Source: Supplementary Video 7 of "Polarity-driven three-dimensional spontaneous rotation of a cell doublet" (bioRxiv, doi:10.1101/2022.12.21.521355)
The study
The authors embed single MDCK II cells (a dog kidney epithelial line) in a thin layer of Matrigel near the coverslip, so that they form two-cell doublets. They combine live imaging, shape measurements, perturbations and physical modelling to ask how force-generating and adhesion proteins relate to cell movement and shape in three dimensions.

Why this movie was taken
It is part of the basic description of the doublets, with no drug or laser perturbation stated. Cells stably express E-cadherin-mNG (green, marks cell-cell junctions) and MRLC-KO1 (grey, myosin regulatory light chain, reports myosin). The frames seem to show four doublets, two per row, each as a pair of panels: left with green (apparently overlaid with grey), right grey alone; this layout is read from the frames, not stated. The clock is hh:mm, from 00:00 to 02:00 over 61 frames, so about 2 min per frame. Scale bar 5 µm. Whether panels are single planes or projections is not stated.

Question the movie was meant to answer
Where is myosin in the doublet relative to E-cadherin, and does its distribution change over time?

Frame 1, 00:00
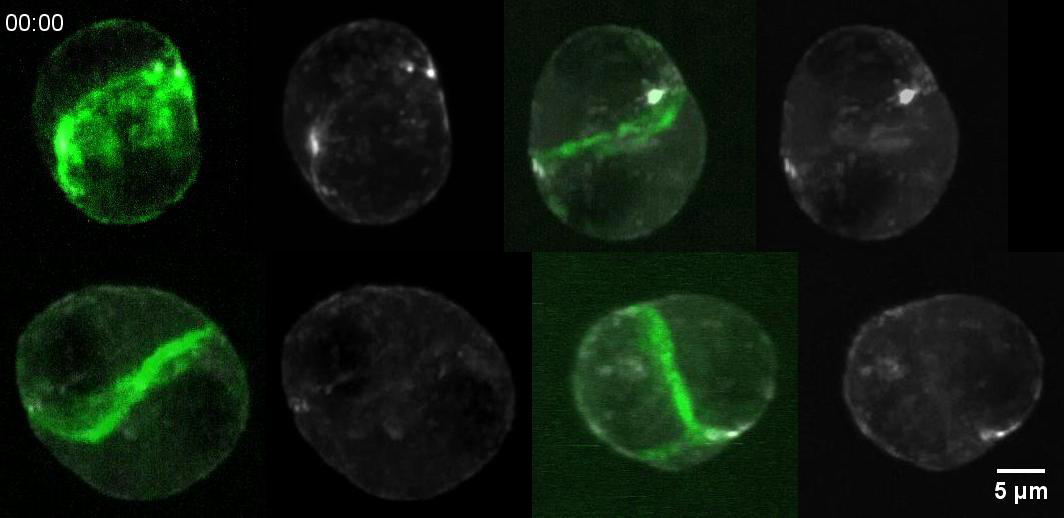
Each doublet is two MDCK cells joined by one E-cadherin-rich contact and enclosed in Matrigel, which their outer surfaces can grip through integrins. E-cadherin binds across the contact and couples through catenins to actin. Non-muscle myosin II, reported here by its regulatory light chain, pulls on actin to tense the cortex and contact. In other work, small MDCK assemblies in Matrigel often rotate, so the test is whether myosin is placed to drive movement or bend the contact, and whether that placement lasts.

At the start, the two proteins are largely separated. E-cadherin fills the cell-cell contact, while myosin is low along it and concentrates in a few patches at the outer cortex, mostly near where the contact meets the surface. The upper-right doublet has one intense cluster near one end of the contact and a weaker one near the other; the upper-left doublet also has patches on opposite sides, and its broad, patchy E-cadherin suggests a contact seen obliquely. The lower-right doublet has one main cluster, beside a contact end that forks: one E-cadherin arm runs to the nearby surface and a fainter one across the lower cell, perhaps a tilted rim or fold. The lower-left doublet has only faint specks, yet its contact is S-shaped, so the cells already bear an asymmetry, perhaps from opposing forces. One frame cannot show whether they are moving.

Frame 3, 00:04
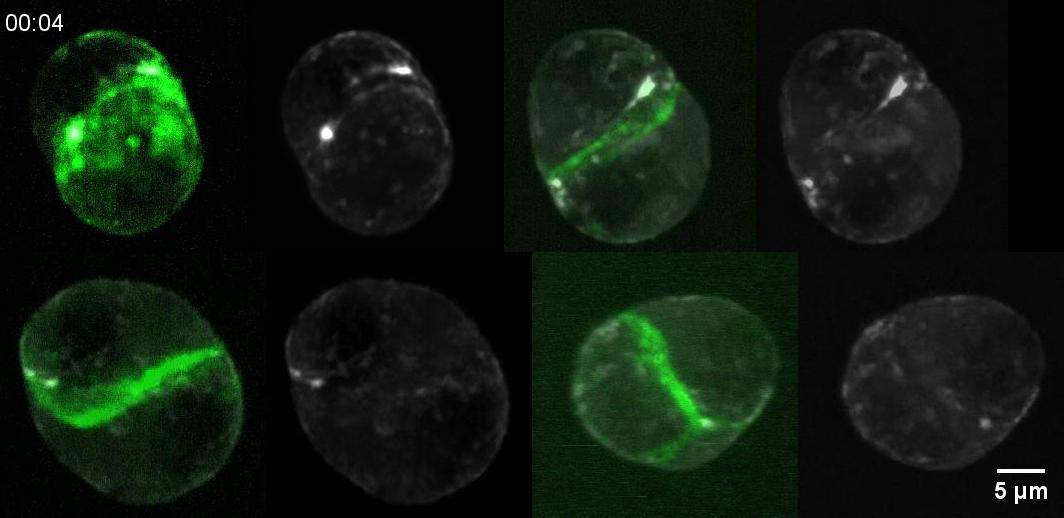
The doublets are already turning, and myosin is reorganising on the same minute timescale. In three of them the E-cadherin contact tilts steadily while staying continuous and bent: by roughly 10° in four minutes in the two right-hand pairs and nearly 20° in the lower-left one. The lower-left contact turns opposite to the two right-hand ones as viewed, so each pair is moving independently rather than the whole gel drifting.

Myosin stays off most of the contact. In the upper-right doublet, the main cluster draws out a tail alongside the contact, suggesting actomyosin cables under tension; in the upper-left, a drawn-out cortical patch condenses into a compact focus while its partner lengthens into a band. Notches deepen where the two cells meet in the upper-left doublet, consistent with local contraction. The lower-left doublet gains bright foci near one contact end, whereas the lower-right one loses most of its cluster yet keeps turning. Individual clusters are therefore short-lived, and brightness alone does not predict rotation; out-of-plane myosin could contribute.

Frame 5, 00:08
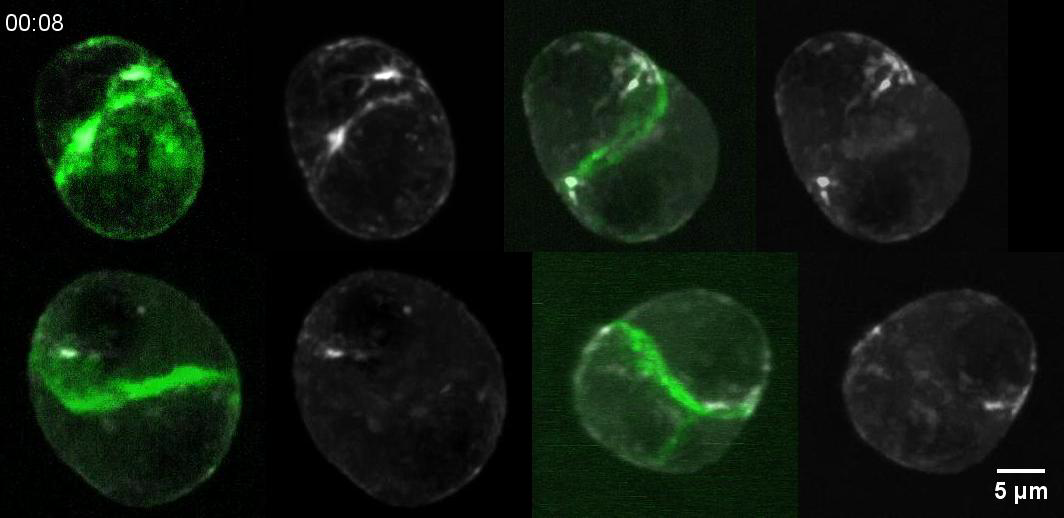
The doublets keep turning, and myosin is repeatedly rebuilt at the ends of the contact, while most of its length stays myosin-poor. The lower-left contact tilts by about another 15° and the two right-hand ones by roughly 10°, in the same directions as before, so rotation persists while clusters turn over.

In the lower-right doublet, myosin passes through a scattered, fibrous state, then gathers into a band along the E-cadherin branch reaching the surface, with a weaker spot at the opposite contact end. The upper-right doublet's large cluster breaks into several foci as a compact one forms at the other end; the contact bends into an S, consistent with both cells pulling from opposite ends. The lower-left focus merges, then shifts inward in the direction of rotation, probably carried with the cell.

In the upper-left doublet, one focus sprouts fibres along the contact, probably actomyosin cables. Its notches shallow, so their earlier deepening was transient, or the pair has tilted.

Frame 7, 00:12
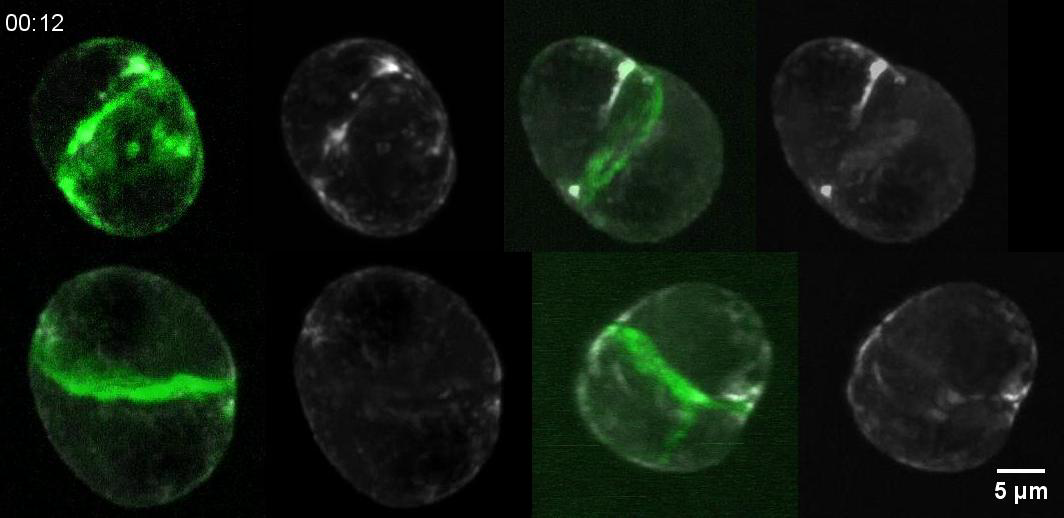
Myosin keeps disassembling and reforming at the contact ends, but the doublets no longer turn equally. The lower-left contact swings another 10° or so in its established direction even as its myosin focus splits into a small fork, moves back toward the cortex and fades. This weakens my idea that the focus was simply carried inward with the cell. Meanwhile myosin brightens beside the opposite contact end until it matches the fading focus, so the two ends may take turns, and rotation does not wait for either.

In the upper-right doublet, scattered foci coalesce into a dense cortical cluster with an inward tail, as expected if actomyosin contracts and gathers its filaments. The contact steepens and widens into two E-cadherin strands, probably because it tilts out of view.

The upper-left stellate focus peaks, then fades as myosin returns beside the surface notch. In the lower-right doublet, the contact slows to about 5° in four minutes while myosin dominance shifts briefly to the opposite end and back, so rotation can slow without myosin disappearing.

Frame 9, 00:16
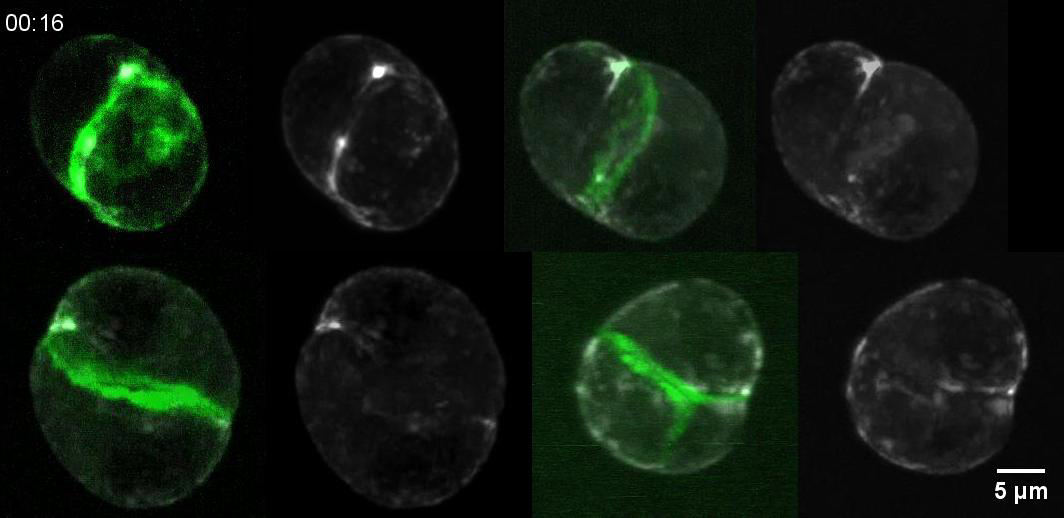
Myosin is gathering into tighter foci and cables at the contact ends, and in the lower-left doublet it seems to sit ahead of the turning contact. That contact swings about 15° further in its established direction. A patch beside its right-hand end brightens and then fades as the contact reaches it, while a diffuse patch beyond the opposite end condenses into a focus with a slight surface notch. This is the arrangement expected if each cell pulls one contact end toward its own myosin, though timing alone cannot prove it.

In the upper-left doublet, a compact focus forms at the notch and a continuous cable runs along the steepening contact. In the lower-right, myosin draws into a line along the E-cadherin branch as a notch forms, yet the contact barely turns. Myosin can therefore line part of a contact, and may tighten its edge without driving rotation.

The upper-right tail frays, then shortens into a cortical wedge, probably by contraction, while the opposite focus disperses.

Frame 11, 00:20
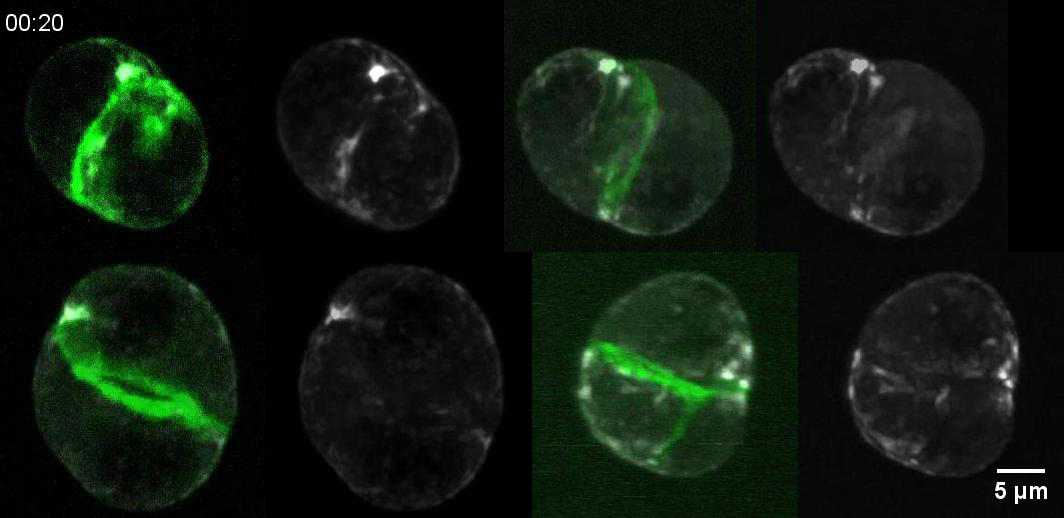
Myosin is contracting into compact cortical foci, and in three doublets these now sit on the side toward which the contact is turning. In the upper-right doublet, the wedge shrinks, then rebuilds as a dense focus with a thin inward filament. It lies ahead of the contact's upper end as the contact steepens by roughly 12°. The lower-left focus survives this interval, strengthening and shifting about 1 µm along the cortex in the direction of rotation, with hooked E-cadherin trailing behind it. The contact turns nearly 10° further and opens into two strands, probably by tilting so that a brighter rim surrounds a dimmer centre, though a small apical patch opening in the contact is also possible.

In the lower-right doublet, the myosin line breaks into foci around the contact end and short internal rods. The main contact straightens and picks up to about 12° of turning, while its notch flattens, perhaps because that contraction relaxed.

The upper-left cable also fragments while its notch focus persists. Myosin along the contact is therefore transient here, whereas the contact edge repeatedly regains it. This supports cortical pulling at opposite ends, but does not prove it.

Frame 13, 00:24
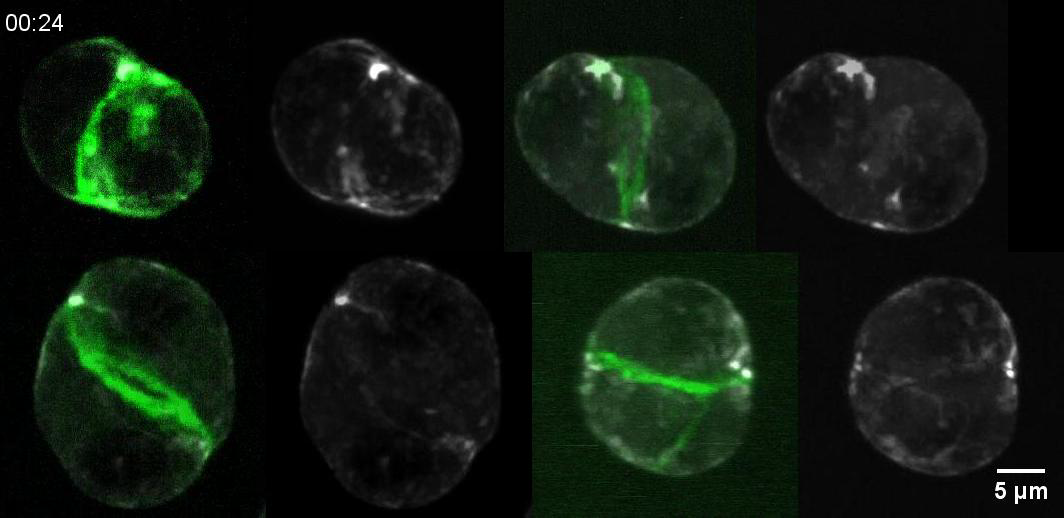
All four doublets are now turning with myosin foci near the ends of their contacts. The lower-left contact swings nearly 10° further in its established direction. Its cortical focus first dims and thins, then condenses into a tight spot about 1 µm further along the surface in that direction, with a fine inward filament. Diffuse myosin gathers near the opposite end.

In the upper-right doublet, the main cluster sprouts inward prongs, then merges into a larger star. A second focus appears inside the other cell, just ahead of the contact's lower end, which moves toward it as the contact becomes nearly upright. Each cell thus has myosin ahead of one contact end, as expected for opposed pulling, though the focus could also be a consequence of turning.

The lower-right contact turns by a little under 10° as internal rods vanish and compact edge spots persist. This again separates rotation from myosin along the contact. In the upper-left doublet, the cable becomes diffuse while myosin spreads along the lower cortex, yet its contact steepens by 10–15° in the same sense as the two right-hand pairs.

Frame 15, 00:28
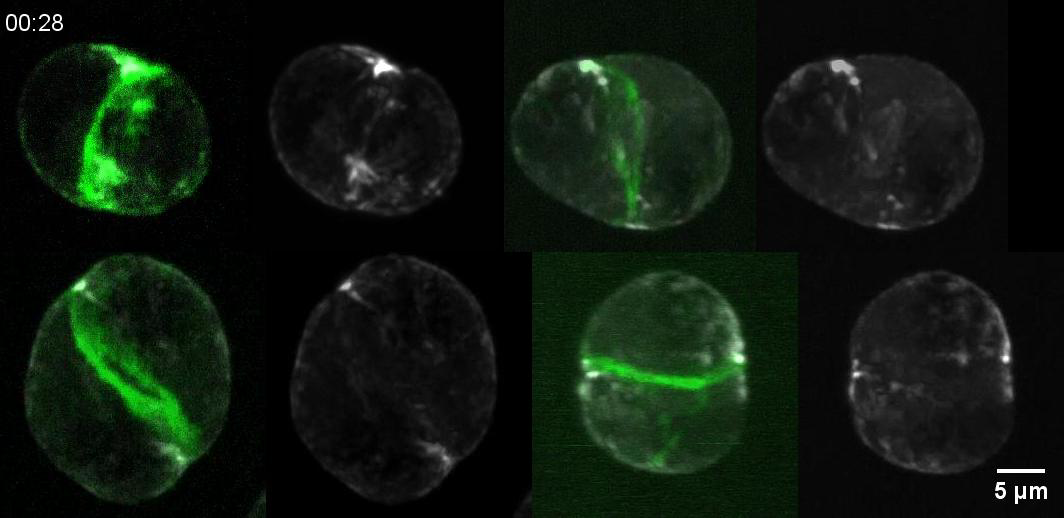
Opposed myosin foci continue to accompany rotation, now most clearly in the lower-right doublet. Its contact turns by nearly 10° in the established direction and bows smoothly, while edge myosin lies just ahead of both ends, on opposite sides of the contact. The right-hand foci merge and then weaken as turning continues, so the arrangement outlasts any one cluster.

The lower-left contact swings another 10° or so. Its leading focus moves further along the cortex but dims, while scattered myosin near the other end gathers into a fan at a deepening surface notch, consistent with local contraction.

In the upper-right doublet, the contact passes upright and its upper end approaches the main cluster. That cluster fans into inward filaments, then retracts into a compact focus, while the opposite focus breaks up.

The upper-left contact hardly turns. Its lower cortical myosin gives way to an inward star beside the contact, where E-cadherin also appears brighter, so myosin gathering does not always produce rotation.

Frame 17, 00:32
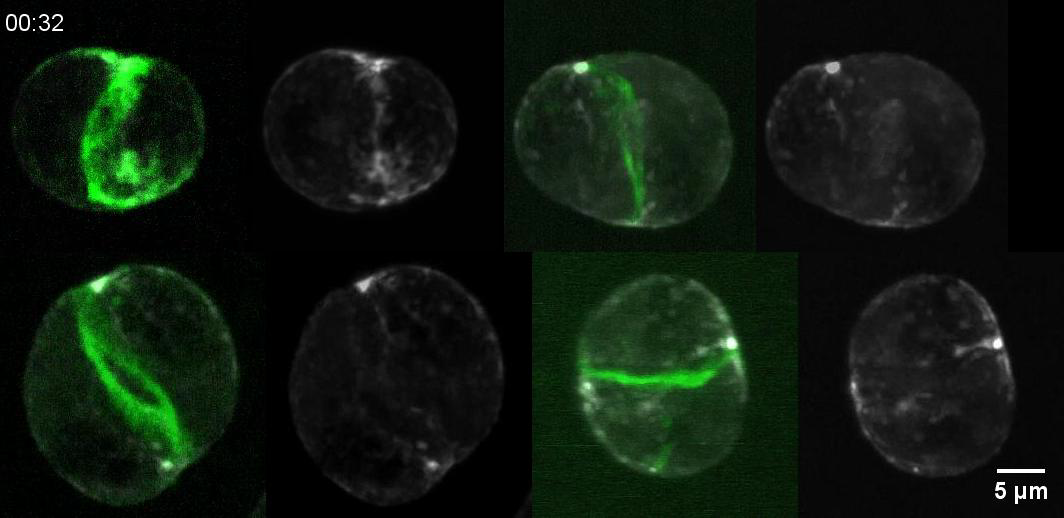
The doublets keep turning while myosin contracts into single dense foci ahead of the contact ends. In the lower-right doublet, the scattered edge myosin rebuilds as one focus with an inward prong, over 1 µm further along the cortex. The nearby contact end hooks up toward it, turning the contact by roughly 10° overall, while weaker myosin spreads along the cortex ahead of the opposite end. This local bend is what a pull on the contact edge would produce.

In the lower-left doublet, both foci advance along the surface with the contact, which turns several degrees more. One brightens as the opposite fan compacts and then shrinks, so the two ends are not matched in strength. The upper-right cluster condenses into a compact cortical spot as the contact leans slightly toward it.

The upper-left star disperses into a thin myosin line and diffuse patch, and after its brief pause the contact steepens by more than 10°. Its E-cadherin also broadens into a partial ring, probably because the contact is tilting toward face-on, so this pair seems to turn in the plane and tilt out of it together.

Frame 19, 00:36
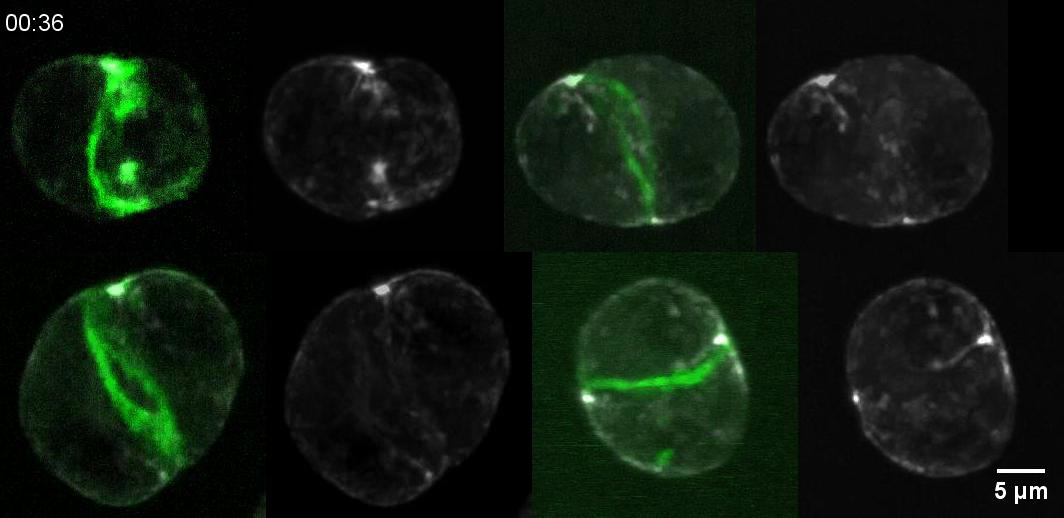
The cells keep rebuilding myosin as opposed foci at the contact edges while most of the contact stays myosin-poor. In the lower-right doublet, scattered cortical myosin condenses into one spot just ahead of the left contact end, facing the focus at the other end, which trails a long inward filament. The contact turns about 10° and closes on both. In the upper-right doublet, diffuse prongs near the lower contact end collapse into a cortical spot and the upper cluster broadens, its filament curling inward. The contact and whole outline turn together, so this is rotation of the pair, not just bending of the contact.

In the lower-left doublet, the upper focus moves more than 1 µm along the cortex as a notch forms there and the opposite focus fades. The contact still turns 7–8°, its usual pace, so uneven myosin at the two ends does not stall it.

In the upper-left doublet, the myosin line vanishes and an internal patch tightens together with an E-cadherin spot, suggesting that contraction gathers adhesion complexes.

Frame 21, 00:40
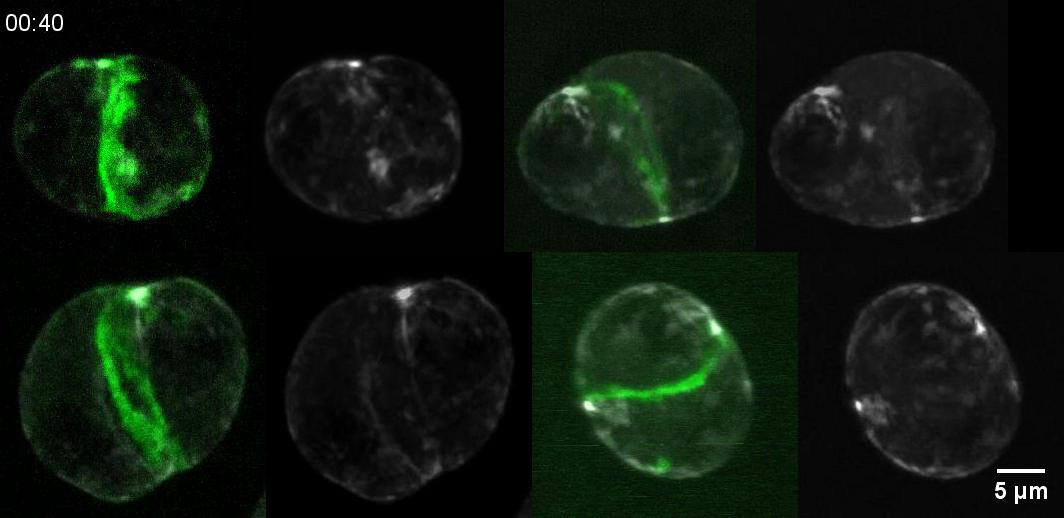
The doublets keep turning while their edge foci open into fans and filaments reaching into each cell. This fits contractile actomyosin that spreads from the contact edge and recondenses, rather than fixed structures. In the lower-right doublet, the right focus almost disperses and loses its long filament, then rebuilds in the upper cell. The left one spreads into a fan in the lower cell. Each lies ahead of its contact end, and the contact turns by 5–10° and bows, showing that opposed placement survives turnover.

In the upper-right doublet, the main cluster splits into beads and then a swirl of filaments beneath a flattened surface. The compact opposite focus travels with its contact end.

The lower-left focus advances about 2 µm along the cortex and grows a long inward cable, while the contact turns by roughly 10°. At the cell's radius that is the same distance, so the focus holds its lead over the contact instead of running away from it.

In the upper-left, the E-cadherin ring narrows toward a straighter contact, consistent with out-of-plane tilting. Its inner spot dims and returns, so I cannot tie it to contraction.

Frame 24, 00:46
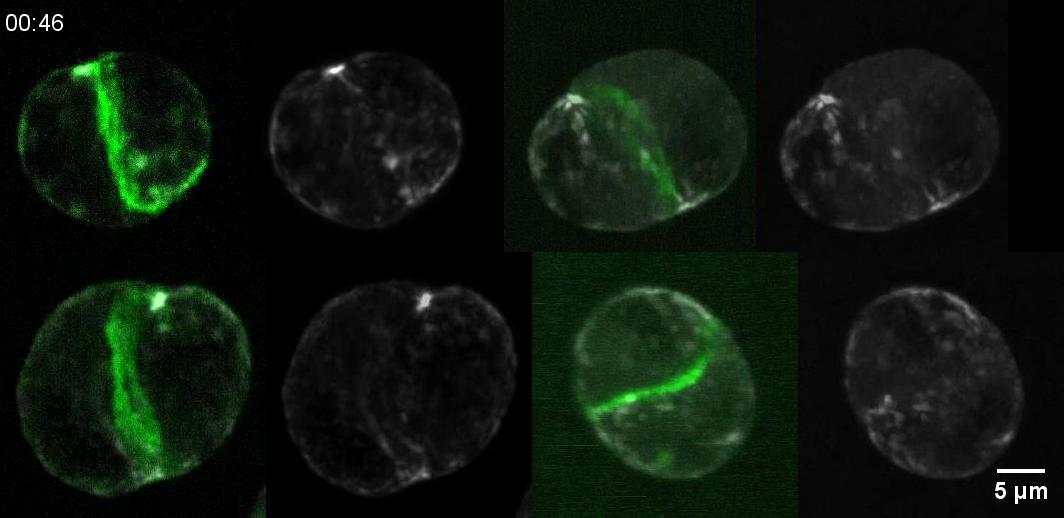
All four doublets are turning with myosin ahead of their contact ends, and the upper-left one now shows this arrangement plainly. Its upper focus condenses, slides along the cortex and grows an inward filament, while patchy myosin lies beyond the opposite end. The contact turns by 15–20° between them, and E-cadherin continues from it in a J along the lower surface, so the interface is probably still partly tilted out of plane.

In the upper-right doublet, both foci splay into prongs and cables beside deepening surface notches as the contact turns several degrees, consistent with contraction at its edge.

The lower-left contact swings roughly 12°, and its focus moves along the cortex with it. That focus loses its long cable through a brief fan, then rounds into a spot just inside the surface.

The lower-right foci break into scattered specks, yet its contact turns by nearly 10°. Rotation therefore outlasts bright clusters, perhaps through residual or out-of-plane myosin.

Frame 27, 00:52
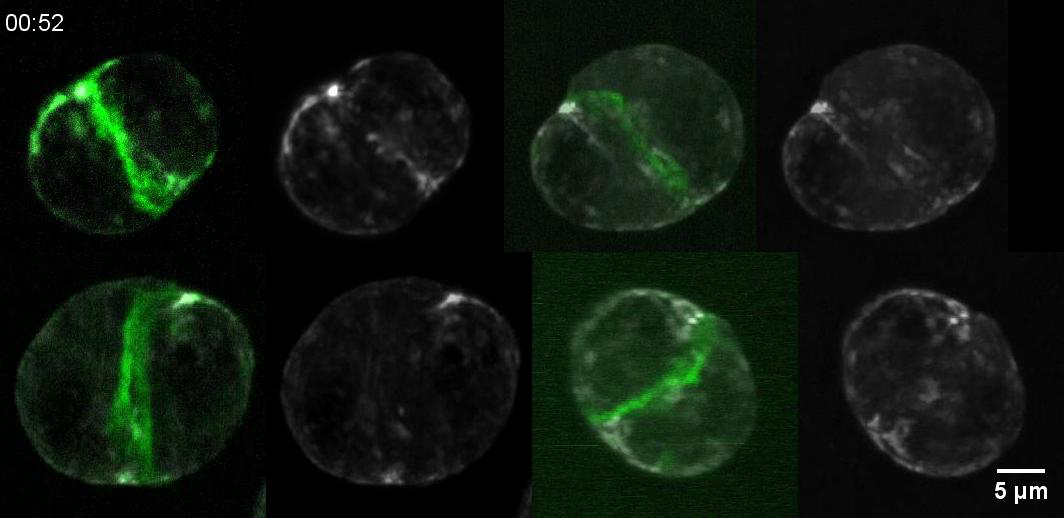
The doublets re-form myosin at the contact edges after it disperses, and all four keep turning. In the lower-right pair, scattered specks regroup into clusters just ahead of both contact ends, one in each cell, as the contact turns about 8°. This restores the opposed arrangement that had been lost. The lower-left focus spreads into a cortical arc, dims, then re-forms about 3 µm further on, while a cable beside the contact appears and disappears. Its contact becomes nearly upright after turning about 13°, which carries its edge nearly as far, so the rebuilt focus regains the same lead.

In the upper-right doublet, the fan collapses into a compact spot with one thin inward filament as its notch sharpens, consistent with contraction. The opposite focus fades, yet the contact turns roughly 10°, so the ends need not be equally active at once.

The upper-left contact turns over 10° and its notch deepens around the focus. E-cadherin and myosin both brighten along one cell's outer cortex beside it, while the J-shaped arm shortens. Probably the contact's rim is tilting into view, though cortical recruitment is possible.

